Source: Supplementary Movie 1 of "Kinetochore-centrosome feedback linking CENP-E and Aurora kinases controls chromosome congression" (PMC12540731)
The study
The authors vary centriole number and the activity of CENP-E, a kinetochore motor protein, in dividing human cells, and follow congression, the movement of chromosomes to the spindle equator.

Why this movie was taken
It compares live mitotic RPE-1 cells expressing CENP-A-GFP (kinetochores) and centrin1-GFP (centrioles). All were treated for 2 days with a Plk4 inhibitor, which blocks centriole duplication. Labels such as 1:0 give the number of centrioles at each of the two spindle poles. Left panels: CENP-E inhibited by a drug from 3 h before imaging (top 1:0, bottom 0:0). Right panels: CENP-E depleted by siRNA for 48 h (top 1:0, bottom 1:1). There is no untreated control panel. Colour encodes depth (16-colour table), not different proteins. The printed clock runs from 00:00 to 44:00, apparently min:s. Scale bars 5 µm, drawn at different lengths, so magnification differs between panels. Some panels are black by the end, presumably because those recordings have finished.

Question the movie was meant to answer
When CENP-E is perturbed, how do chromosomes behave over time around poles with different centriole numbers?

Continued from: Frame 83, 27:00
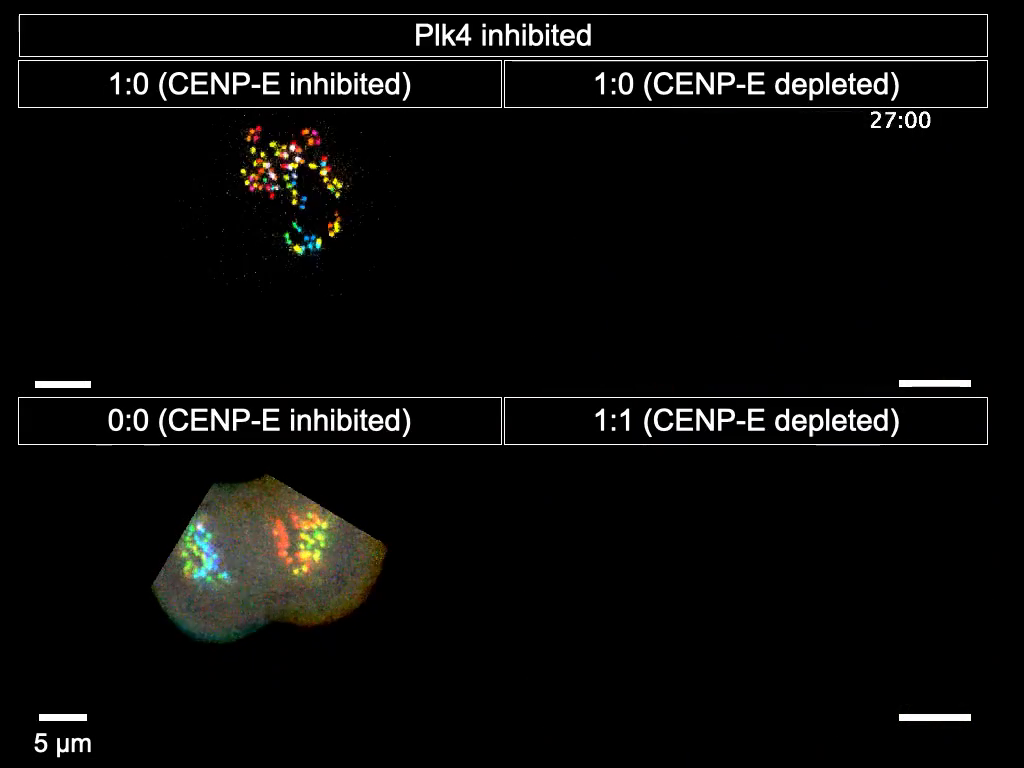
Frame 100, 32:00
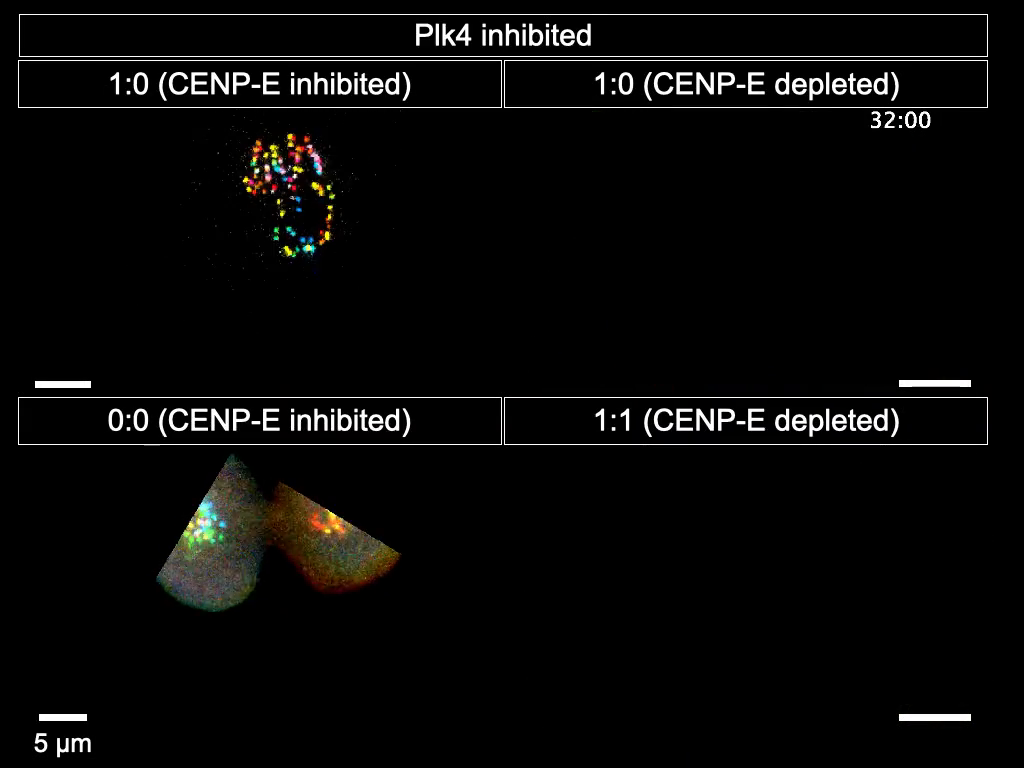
The 0:0 inhibited cell now completes most of its cleavage, so acentriolar spindle poles have not prevented cytokinesis from nearing completion with CENP-E inhibited. The furrow deepens slowly until about 29:00, then faster, leaving a neck of roughly 4 µm in view by 32:00. Indentation is now visible on the formerly obscured flank too, so the actomyosin ring is drawing in membrane from both sides, probably compacting the spindle midzone between the daughters. Abscission is not seen. The kinetochore groups lie farther apart, probably 12 µm or more, and the left-hand group rounds from a disc into a cluster, perhaps as telophase chromosomes gather. Both groups drift into the cropped edge, so the lost kinetochores are not evidence of chromosome loss and the distance is approximate.

The 1:0 inhibited cell's kinetochores shuffle locally: the two upper protrusions merge into a more even arch, while the oval shortens slightly, from about 11.5 to 10.5 µm. No anaphase is recognisable and no furrow can be judged, because the cell outline is not visible, so the state of its checkpoint stays unknown and its polar chromosomes still cannot be identified.

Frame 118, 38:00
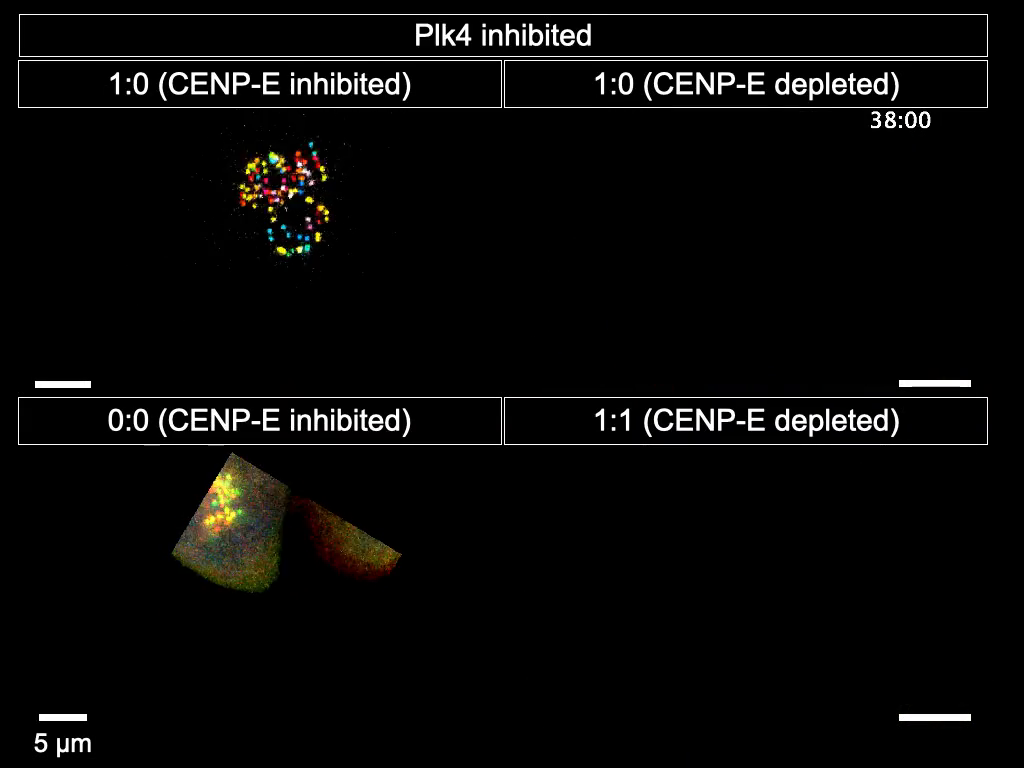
The 0:0 inhibited cell finishes most of its furrow ingression and now looks like two daughters, so contraction can bring acentriolar division close to completion with CENP-E inhibited. The roughly 4 µm neck disappears between 32:00 and 33:00, faster than the earlier furrowing, leaving a gap of about 2 µm. Some of that speed may be apparent, because the left-hand daughter shifts by a similar distance toward the crop and could carry part of the neck out of view. By 38:00 the daughters come closer again at the crop edge. A thin midzone bridge could still join them, so abscission is not established. The remaining visible kinetochore group shifts about 2 µm toward its sister cell and changes depth, probably as that daughter rolls or begins respreading.

The 1:0 inhibited cell still shows no recognisable anaphase. Its arch folds into a second, smaller loop beside the original hollow, with kinetochores crossing between them, and the whole array shortens to about 9 µm. Tilt or genuine prometaphase rearrangement could produce this, and two overlapping sister groups cannot be excluded in this view; no single plate has formed.

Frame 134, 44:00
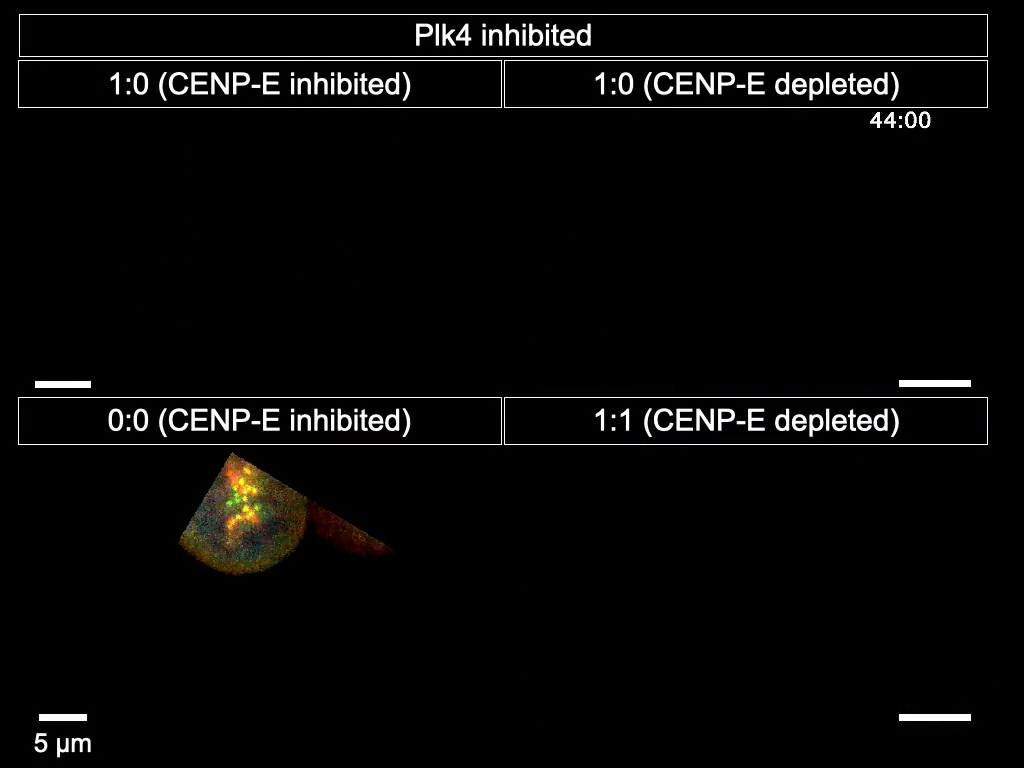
The 0:0 inhibited cell is settling into two daughters, so division without centrioles and with CENP-E inhibited has gone from alignment to at least near-complete cytokinesis in this movie. The daughter still in view loses its flat inner side, bulges by about 2 µm and presses against its sister, nearly closing the remaining gap. Relaxing cortical tension after furrowing probably allows this, although abscission remains unseen. Its centromeres, which keep CENP-A after mitosis, shift about 2 µm the same way and spread into a looser band. Because the cell edge moves similarly, most of that shift is probably cell movement or rolling.

The 1:0 inhibited cell shows no recognisable anaphase when its recording ends after 42:00. Its smaller loop breaks up while the main hollow reopens, so the two-loop form was transient and favours tilt or local rearrangement. One kinetochore pair now stands about 1.5 µm clear of the array's rim, its sisters pointing away from it, as a chromosome outside the main mass would, but with no pole visible its position cannot be interpreted. Single cells, uncertain mitotic ages and no untreated control mean that the 0:0 and 1:0 outcomes cannot establish whether centrioles increase the dependence on CENP-E.

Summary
In other work, dynein draws early-captured chromosomes poleward, and CENP-E helps bring polar ones to the equator as their sister kinetochores become bi-oriented. Here CENP-E is depleted or inhibited, yet most chromosomes are already aligned at 00:00 in three cells. In the 1:0 depleted cell, stragglers sit only on the side of the probable centriole. One joins the plate by 05:00 and another, which began about 3 µm from the centriole with its sisters along the spindle axis, reaches the edge at 13:00–15:00. The two that began within 2 µm are still uncongressed at 26:00. In the 1:1 depleted cell, one chromosome reaches the plate by about 09:00, a second on the other side advances about 1.5 µm between 15:00 and 19:00 without arriving, and others stay around both poles to about 20:00. The 0:0 inhibited cell holds its plate, starts anaphase at 17:00–19:00, furrows from about 25:00 and looks like two daughters from about 33:00, with abscission unseen. The 1:0 inhibited cell shows a shifting oval kinetochore array to about 42:00, with no recognisable anaphase, although oblique sister separation cannot be excluded. Unattached polar kinetochores probably sustain the checkpoint in the depleted cells.

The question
The movie answers this partly. In the depleted cells, uncongressed chromosomes gather around centriole-bearing poles: both poles in the 1:1 cell, and one side only in the 1:0 cell (00:00, 15:00, 21:00). That 1:0 cell is the best evidence, because its two poles share one cytoplasm. Chromosomes can still reach the plate, one at a time (05:00, 09:00, 13:00–15:00), but those that did were already some distance from a centriole. The 0:0 cell shows none at either pole and divides (19:00–44:00), but its plate had formed before imaging, so congression itself was not seen. The 1:0 inhibited cell is uninterpretable for polar position. Single cells, different perturbations, unknown mitotic ages and no untreated control prevent a causal or quantitative conclusion.

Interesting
First, distance from the centriole separated the chromosomes better than sister orientation did. The 1:0 depleted cell's second escapee was axis-aligned and about 3 µm out before it moved, whereas a pair about 1.5 µm from the centriole, also aligned in projection at 00:00, never left. In related RPE-1 work, nearly all polar pairs were bi-oriented by about 2.5 µm from the centrosome, and congression speed did not depend on CENP-E [PMC12540835]. Starting, not travelling, may be the slow step. Confidence is moderate for the positions, low for the cause. Tracking many pairs in 3D with Mad1 and Astrin markers, with and without Aurora B inhibition, would test it.

Second, the last two pairs in that cell flanked the centriole and followed it when the pole swung at about 21:00, so they are evidently tethered. By 26:00 they had diverged: the far-side pair drew in to 0.7 µm while the plate-side pair, now axis-aligned, moved out to 2.5 µm. Far-side chromosomes may meet fewer microtubules from the opposite pole. Confidence is high for the tether, low for the cause. Fixing tracked cells for electron tomography, or acutely inhibiting dynein, would help.

Third, a 1:1 chromosome turned its arms to trail its kinetochores while it moved from about 6.3 to 4.9 µm from the plate (15:00–19:00), then paused by 20:00. Reorientation and advance went together, as if an attachment had changed, but two-dimensional tilt adds error, so confidence is moderate. Faster 3D imaging with labelled microtubules could decide.

